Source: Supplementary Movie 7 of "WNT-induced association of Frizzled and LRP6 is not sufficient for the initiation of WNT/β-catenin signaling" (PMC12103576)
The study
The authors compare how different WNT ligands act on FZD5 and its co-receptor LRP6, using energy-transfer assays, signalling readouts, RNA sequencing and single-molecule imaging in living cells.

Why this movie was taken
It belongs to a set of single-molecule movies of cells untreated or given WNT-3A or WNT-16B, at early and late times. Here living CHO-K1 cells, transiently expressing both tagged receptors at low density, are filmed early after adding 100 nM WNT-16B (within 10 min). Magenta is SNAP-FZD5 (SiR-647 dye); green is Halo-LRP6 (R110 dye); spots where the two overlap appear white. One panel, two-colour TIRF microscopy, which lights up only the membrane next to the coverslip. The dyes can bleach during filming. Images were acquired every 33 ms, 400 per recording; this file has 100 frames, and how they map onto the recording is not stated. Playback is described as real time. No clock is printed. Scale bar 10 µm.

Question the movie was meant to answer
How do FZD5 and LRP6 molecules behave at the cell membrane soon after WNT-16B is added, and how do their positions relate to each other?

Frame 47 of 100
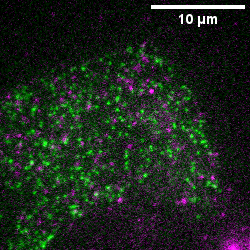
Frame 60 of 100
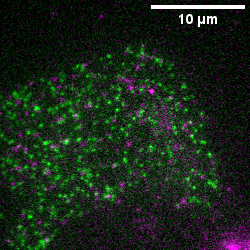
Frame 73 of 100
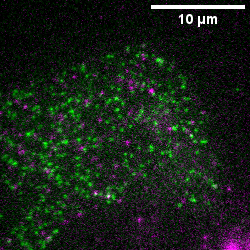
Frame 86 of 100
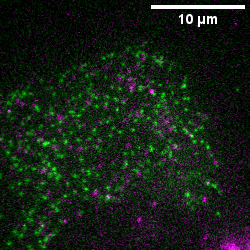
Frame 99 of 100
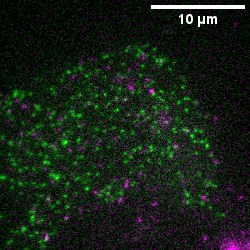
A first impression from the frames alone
A micrometre-scale LRP6 site takes up an FZD5 visitor, loses it, and survives as a loose ring. Seen: LRP6 holds this place from early on. FZD5 switches on inside it at about frame 51, coincides with LRP6 (strongest near frames 57, 71-73 and 80-83), and drops away near 92, while the LRP6 ring persists to the end. This looks like a pre-existing LRP6 platform that FZD5 enters and leaves, not a complex that FZD5 assembles. Established: one coated pit is much smaller than 2 µm. Inference: a clathrin plaque, a cluster of pits or an adhesion-linked zone could fit. If such sites host most long FZD5-LRP6 encounters, encounter time would be set by the membrane site and not by the ligand.

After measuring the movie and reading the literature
One flickering Frizzled dot in an LRP6-rich patch
In one cell, one motionless Frizzled dot lights up for about 40 frames in a crowded LRP6 patch, but it appears and vanishes on the spot as a flickering or bleaching dye could, the LRP6 'ring' is not clearly more ring-like than chance, and in this movie Frizzled dots do not stay longer where LRP6 is dense.

What cannot be tested comes first. The movie has no clathrin, adhesion or super-resolution channel and no dye calibration, so neither a membrane platform nor dye switching can be proved. All that follows rests on one site and one FZD5 episode in one cell, with one cell per comparison movie.

What is seen: the site is among the denser LRP6 areas of the cell throughout (94th-100th percentile), though 3 of 28 density peaks match or beat it. One FZD5 spot lights at frames 51-52, stays within about 0.1 µm and drops at 91-92. LRP6 is within 0.2 µm of it in 62% of those 40 frames, against 20% of flanking frames.

What is not seen is entry, exit or a convincing ring. No FZD5 spot walks in or out. It blinks off at frame 67 and is back at the same place at 95-96. Such same-pixel returns follow 41% of 74 long immobile events in this movie and 47% of 78 for the β2 adrenergic control receptor, well above nearby control positions (13% and 18%). They are therefore not a mark of an FZD5-LRP6 site; blinking is the simplest reading, repeated binding is possible. While FZD5 is lit the LRP6 centre is brighter than its surround; afterwards the hollow is matched by about one place in twenty.

Against my reading: LRP6 at the spot rises and falls with FZD5 (99.9th percentile, for a spot chosen by eye), the dwell is long for this movie, and a better event list shows weak LRP6 enrichment at 195 immobile FZD5 spots (3.2 vs 0.4, SEM 1.0), where my first list showed none. A genuine brief encounter is thus quite possible. It would be the kind the paper already reports, although its own tracking marks no co-locomotion here in 100 of 100 frames.

The wider claim, that such sites set encounter time, came out against in this movie: dwell does not follow LRP6 density (rho 0.01, n=242), and appears only in the late WNT-16B movie, 1 of 5, uncorrected. LRP6 does not change with FZD5 on/off beyond chance in 80 events; the same test detects coupling with WNT-3A.

Large clathrin-coated LRP6 locales are already proposed (PMC12095580). Nothing new is established here. A side point for readers: Movie 8's trace colours appear swapped relative to Movie 7.

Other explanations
Ordinary transient FZD5-LRP6 encounter (about 35%, counted inside the 80% above). For: LRP6 within 2 px in 62% of frames; weak overall LRP6 enrichment at immobile spots. Against: coincidence is intermittent; the authors' tracking shows no co-locomotion here in 100 of 100 frames.
Lasting membrane trap such as a clathrin plaque, pit cluster, adhesion or edge fold (about 10%). For: LRP6-dense throughout; FZD5 signal recurs at one pixel (28-34, 51-91, 95-96). Against: pattern no more stable than elsewhere, no density-dwell link here; no marker, so untested.
Dye or labelled material on the glass under the edge (about 8%). For: immobile magenta spots outside cells, about 12 per 100 µm² against 56 inside, and they too recur at one place (few events). Against: LRP6 rises with it; outside spots are mostly dimmer.
Real LRP6 ring (about 2%): no excess in 45-90, borderline after 92; super-resolution not available.

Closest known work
PMC12095580 (opened), nearest in idea: Wnt-driven LRP6 clustering in large AP2/clathrin-coated locales, possibly plaques. Same: large LRP6 membrane sites. Differs: Wnt-dependent, shown by biochemistry and proximity labelling, no single FZD visits.
PMC12103576 (source, opened): same cells and receptors; confinement and short encounters, no site-level analysis.
PMC4648588 (opened): EGFR becomes immobile in clathrin-coated pits, needs no ligand, and can escape. Same site-based logic; different receptor.
PMC2731173 (abstract only): coated pits versus plaques. PMC4163645 (abstract only): dynamic Lrp6 signalosomes.
What is left as new: nothing established; only the untested idea of a site-set FZD5 dwell.

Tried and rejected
Ring against random places: not supported; 95th percentile after 92. Pattern persistence: ordinary. Enrichment of LRP6 at immobile FZD5 spots: none with the first event list, weak with the corrected list, strong with WNT-3A (19.3 vs 0.9). The first list merged events at one pixel and missed this site. Dwell against LRP6 density: none here, present in late WNT-16B. On/off coupling: chance here. Channel offset: cross-correlation peaks at a 2 px shift (0.037 vs 0.025 at zero), so I resampled LRP6 at 4 offsets: immobile-spot means 1.1-3.7 against random 0.3-0.7, and the site at the 88th-98th percentile, highest at zero shift. Approach test: this site shows no neighbour before onset; 51% of 74 in-cell events do, though dense fields give neighbours by chance, so it cannot prove entry. Movie 8 registration failed with labelled colours, worked swapped.

